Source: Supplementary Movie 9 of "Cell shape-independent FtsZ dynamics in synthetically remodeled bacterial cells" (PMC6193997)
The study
The authors grow Escherichia coli in micron-sized agarose holes of different shapes and sizes, with A22 (perturbs MreB and the rod shape) and cephalexin (blocks division), so that the cells take on the shape of the hole. They then examine the division protein FtsZ at midcell.

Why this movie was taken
It is a FRAP (fluorescence recovery after photobleaching) measurement on one drug-treated cell in a rectangular hole. The cell makes FtsZ-GFP in addition to native FtsZ; the grey signal is FtsZ-GFP. The cell stands upright and is viewed along its long axis, with the confocal focus at the division plane. In these experiments a laser at full power bleaches about half of the FtsZ outline for 0.5-0.7 s; the paper does not say which half in this movie. Single panel, 20 frames, no printed clock; the methods give 1-2 s between images, at room temperature. Scale bar 1 µm.

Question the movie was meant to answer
How does FtsZ-GFP fluorescence in the bleached and unbleached parts of the cell change over time around the bleaching?

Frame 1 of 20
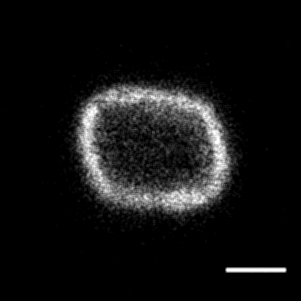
FtsZ, the bacterial tubulin homologue, is holding a closed division ring against the inner membrane of this *E. coli* cell, and the ring has taken on the cell's moulded shape. In view down the long axis, FtsZ-GFP traces a rounded rectangle about 2.4 by 2 µm, much wider than a normal rod of roughly 1 µm. A22 disturbs MreB-guided rod shape, while cephalexin blocks septal wall synthesis by inhibiting FtsI, so the ring can assemble but should not complete constriction.

From other work, FtsZ-GTP polymerises into short filaments tethered to the membrane by FtsA and ZipA. GTP hydrolysis makes them treadmill and shed subunits, which exchange with a cytoplasmic pool within seconds to tens of seconds. Bleaching half the outline will test whether that turnover persists in this shape: exchange should refill the dark half while diluting the bright half with bleached subunits.

The ring still looks unbleached, since no half is dark. FtsZ-GFP is concentrated along all four sides, with denser stretches and a thinner spot at one corner, probably reflecting patchy filament clusters. The dim interior fits a diffuse cytoplasmic pool, although out-of-focus light may contribute. A single frame cannot show whether subunits are exchanging.

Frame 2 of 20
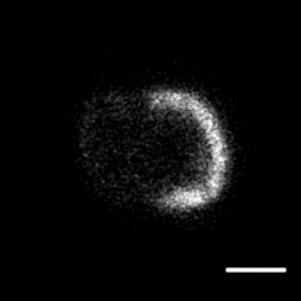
The laser has erased the fluorescence from one half of the division ring, but it has probably left the FtsZ filaments in place. Bleaching destroys the GFP chromophore, so the dark half most likely still carries FtsZ on the membrane, now invisible. The other half keeps its bright arc, dense stretches and nearly all its intensity, which argues against the whole ring coming apart.

The bright arc ends fairly abruptly along both long sides, so labelled FtsZ has not spread far along the ring since the pulse. This fits membrane-tethered polymers, which move far more slowly than free subunits. The interior has dropped to about half on both sides of the cell, probably because cytoplasmic FtsZ-GFP diffused through the beam during the 0.5–0.7 s pulse and mixed, leaving a partly bleached pool; lost haze from the bleached membrane adds to the drop.

A faint trace of the bleached outline remains, about a tenth of its earlier signal. It could be incompletely bleached GFP or the first exchanged subunits, and this frame cannot separate them. It serves as the baseline for recovery.

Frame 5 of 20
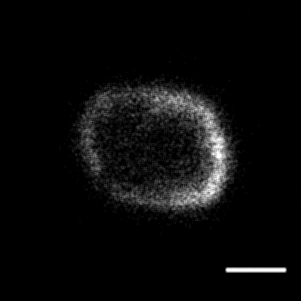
FtsZ is exchanging subunits around the whole ring, so the filaments turn over even in this moulded, drug-treated cell. Within three image intervals, about 3-6 s, the bleached half regains a dim but nearly continuous outline, while the unbleached half fades, especially along its two long sides. This reciprocal change fits bright subunits leaving and bleached ones replacing them; imaging bleaching may add to the fading but cannot refill the dark half.

The far short wall, over 1 µm from the bleach edge, brightens early rather than waiting for a front to creep along the membrane. Treadmilling at the roughly 30 nm/s reported elsewhere would cover only 0.1-0.2 µm in this time, so most subunits probably arrive through the cytoplasm. Local movement may still help blur the once-sharp bleach edges.

Recovery is incomplete and patchy: one corner stays weak, and the opposite short wall remains brightest, perhaps because denser filament clusters there retain more labelled FtsZ.

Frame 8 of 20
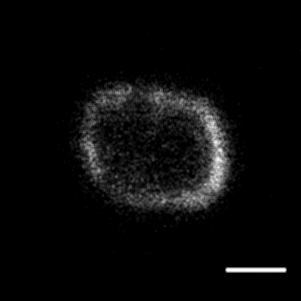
FtsZ subunits keep exchanging between the two halves of the ring, and the imbalance left by the laser is now less than half its starting size. About 6-12 s after the bleach, the formerly dark short wall and its corner with the upper long wall are clearly brighter than 3-6 s ago, while the unbleached short wall has lost some of its intensity. Since the bleach, one half has gained nearly as much as the other has lost, and the ring's total has fallen by only about 6%, which is what redistribution predicts and imaging bleaching alone does not. The two sides are not yet equal: the unbleached half is still about twice as bright.

The imbalance halved in about four image intervals, roughly 4-9 s. This is as fast as, or somewhat faster than, the recovery half-times of about 9-30 s reported for the *E. coli* Z ring (PMC2432035), so the drugs and the moulded shape have not slowed turnover noticeably.

The ring keeps its rounded-rectangular outline throughout, so the assembly persists while its subunits are replaced, probably through GTP hydrolysis and reassembly from the cytoplasm. The refilled half is still uneven, with its lower corner weak. The sharper clump and gap along the upper long wall could be filament rearrangement or noise in a dim signal.

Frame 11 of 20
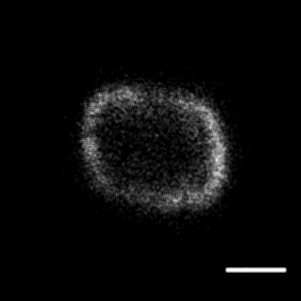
FtsZ exchange has removed about three quarters of the imbalance between the two halves of the ring, about 9-18 s after the bleach, but balance has not been reached: the unbleached half is still about 1.5 times as bright. The unbleached short wall keeps losing labelled subunits, yet remains clearly brighter than the refilled one, whose corner shared with the upper long wall has gained signal. The difference is closing more slowly than at first, as expected when both halves draw on one shared, increasingly mixed pool: the more alike their bright and bleached fractions become, the smaller the net transfer.

Neither half should regain its original brightness, because the laser destroyed part of the cell's finite GFP and new synthesis is negligible over seconds. The refilled half now stands at about 40% of its starting signal. Imaging bleaching may also contribute to the dimming.

FtsZ is also rearranging locally. The gap seen on the upper long wall in frame 8 has widened and extended into the unbleached half, so that stretch is now dimmer than the refilled wall beside it. Equal mixing cannot make an unbleached stretch darker than its bleached neighbour, so filaments there have probably thinned or moved. The lower corner of the refilled half remains weak although it was as bright as its neighbours before the bleach, which suggests a passing lack of filaments rather than a permanently sparse site.

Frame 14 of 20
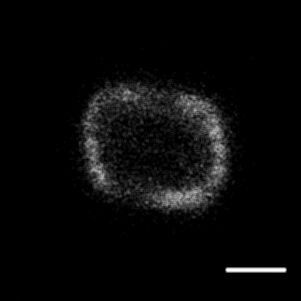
FtsZ exchange is now changing the balance between the two halves very little. About 12-24 s after the bleach, both halves have dimmed by about a tenth since frame 11, and the unbleached half stays about 1.5 times as bright as the refilled one. Their parallel loss, unlike the earlier opposite changes, points to imaging bleaching or slight loss of focus more than to net transfer. Much of the remaining unevenness looks like the ring's patchy filament density: separate dense stretches sit on both halves, with dimmer stretches along each long wall.

The clusters themselves appear to be remodelling. A dense stretch on the lower long wall, in the unbleached half, strengthens and stays through this interval while the neighbouring short wall fades. Its peak and its edge have advanced by roughly 0.1-0.2 µm toward the refilled half, a distance treadmilling could cover. The gap on the upper long wall is still open, so it is more than a brief flicker.

The short-wall side of the weak lower corner has also gained signal, while the other refilled corner has faded. As signal appears there, the dim stretch lies further along the lower long wall, about 0.3-0.4 µm from its place in frame 5, or roughly 20-50 nm/s. This resembles a gap between treadmilling filaments, although noise limits the claim.

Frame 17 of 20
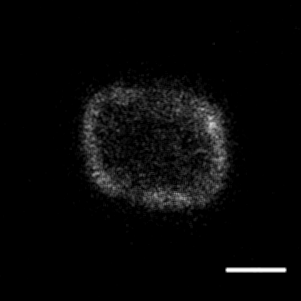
FtsZ has exchanged far enough that the two halves differ only moderately, about 15-30 s after the bleach: the unbleached half is now about a third brighter, against half again as bright in frame 14. Both halves dim in this interval, the unbleached one by about 22% and the refilled one by about 12%, and the refilled short wall dims too. This loss comes faster than the ring's slow early decline, so slight defocus may join imaging bleaching; the steeper fall of the unbleached half still fits continuing exchange or local loss of filaments.

The lower corner of the refilled half now carries a continuous band that bends onto the lower long wall, so FtsZ can occupy that curve and the earlier weakness was not permanent.

The dense stretch on the lower long wall loses intensity as its peak moves a further 0.1 µm or so toward the refilled half, with one backward step between images. Its drift since frame 12, about 50-60 nm per image or 25-60 nm/s, overlaps the 20-40 nm/s treadmilling reported in *E. coli* (PMC7840769), so treadmilling is a reasonable reading, though not proven in one noisy recording. By contrast, a cluster where the unbleached short wall meets the upper long wall holds its place and brightness while its neighbours fade. The outline keeps its rounded-rectangular shape, with no sign of constriction.

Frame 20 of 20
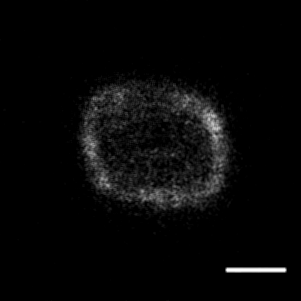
FtsZ turnover has brought the ring to a near plateau, about 18-36 s after the bleach. Neither half shows a consistent further gain or loss, as expected once exchange carries similar mixtures of bright and bleached subunits both ways. The halves are similar but not equal: the unbleached one is still about a third brighter, against about a tenth brighter before the bleach.

Much of the remaining excess sits in the dense stretch where the unbleached short wall meets the upper long wall, which persists in every image here and does not move measurably. A local filament cluster that stays put while its subunits exchange would explain it; some slowly exchanging FtsZ is also possible, and one FRAP trace cannot separate them. The moving cluster on the lower long wall no longer stands out, the gap on the upper long wall remains, and the once-weak lower corner of the refilled half still carries signal, while brightness elsewhere flickers.

Overall, the bleached half recovered as the unbleached half faded, and the outline kept its size and rounded-rectangular shape. FtsZ therefore remains dynamic in this moulded cell. The absence of visible constriction is expected with division blocked, but half a minute would be too short to reveal it even in a dividing cell, where constriction takes about 20 min (PMC2432035).

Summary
FtsZ forms a membrane-tethered division ring whose subunits exchange while the assembly persists. From other work, GTP hydrolysis drives this turnover, and FtsA and ZipA anchor the filaments. In this A22- and cephalexin-treated cell, FtsZ-GFP traces a rounded rectangle of about 2.4 by 2 µm before bleaching (frame 1). The laser darkens one half to about a tenth of its signal and halves the interior (frame 2). Within about 3-6 s the dark half regains a dim outline, including its far short wall, while the other half fades (frame 5). The imbalance has more than halved by 6-12 s (frame 8) and lost about three quarters by 9-18 s (frame 11). It then changes little to 12-24 s (frame 14), and by 15-36 s (frames 17-20) the ring is near a plateau with the unbleached half still about a third brighter. The total is nearly steady at first, as redistribution predicts, then both halves dim together, probably from imaging bleaching and slight defocus. Bright and bleached subunits most likely mix through the cytoplasm, while dense stretches and gaps shift along the wall at speeds compatible with treadmilling. The outline keeps its size and shape, with no visible constriction, though the recording is too short to test constriction.

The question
FtsZ-GFP fluorescence rises in the bleached half while it falls in the unbleached half, until the two are similar but not equal. Frame 1 gives the unbleached ring, frame 2 the bleach, frames 2 to 5 the fastest opposing changes, frames 8 and 11 the slower convergence, frame 14 the first parallel dimming, and frames 17 and 20 the plateau. The bleached half peaks at about 40% of its starting signal near frames 11-12. The movie answers the direction of change clearly: the rise requires labelled FtsZ to enter the bleached half. It answers the rate only partly. The imbalance halves in about four intervals, or 4-9 s, as fast as or somewhat faster than the 9-30 s reported for FtsZ recovery in *E. coli* (PMC2432035), but the interval is known only as 1-2 s, the signal is noisy, there is no unbleached control cell, and imaging bleaching is uncorrected.

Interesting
First, FtsZ structures appear to travel along the wall. A dense stretch on the lower long wall advances about 0.3 µm toward the refilled half over frames 12-17, and a gap near the lower corner of the refilled half shifts about 0.4 µm the opposite way over frames 5-15. Both fall near 20-60 nm/s, overlapping reported treadmilling at 20-40 nm/s (PMC7840769). Confidence is moderate, because peaks are noisy and uneven recovery could mimic motion. Faster imaging of an unbleached ring with kymographs, and a GTPase-slow FtsZ84 mutant, would test it; FtsZ84 is known to turn over about nine times more slowly (PMC2432035).

Second, the middle of the upper long wall is bright in frame 1, but a gap opens there around frame 8, widens into the unbleached half and lasts to frame 20, at about a quarter of the starting signal. It becomes dimmer than the refilled wall beside it, so filaments have probably thinned or moved; tilt or focus drift could contribute. Confidence is moderate. A membrane dye imaged alongside would test this.

Third, a dense stretch where the unbleached short wall meets the upper long wall stays in place from about frame 15 to frame 20. It could be a cluster whose subunits exchange in place or slowly exchanging FtsZ; another cell of the same study shows an immobile bright spot (Supplementary Movie 7). Confidence is moderate that it stays, low on the cause. Bleaching that spot alone, or tracking single molecules, would separate these.

Fourth, the far bleached short wall recovers early, without a visible front from the bleach edges, which suggests cytoplasmic delivery. However, the unbleached half fades first along the long walls toward the bleach edges, so local exchange may add to it. Confidence is moderate. Faster FRAP with kymographs around the outline would test it.

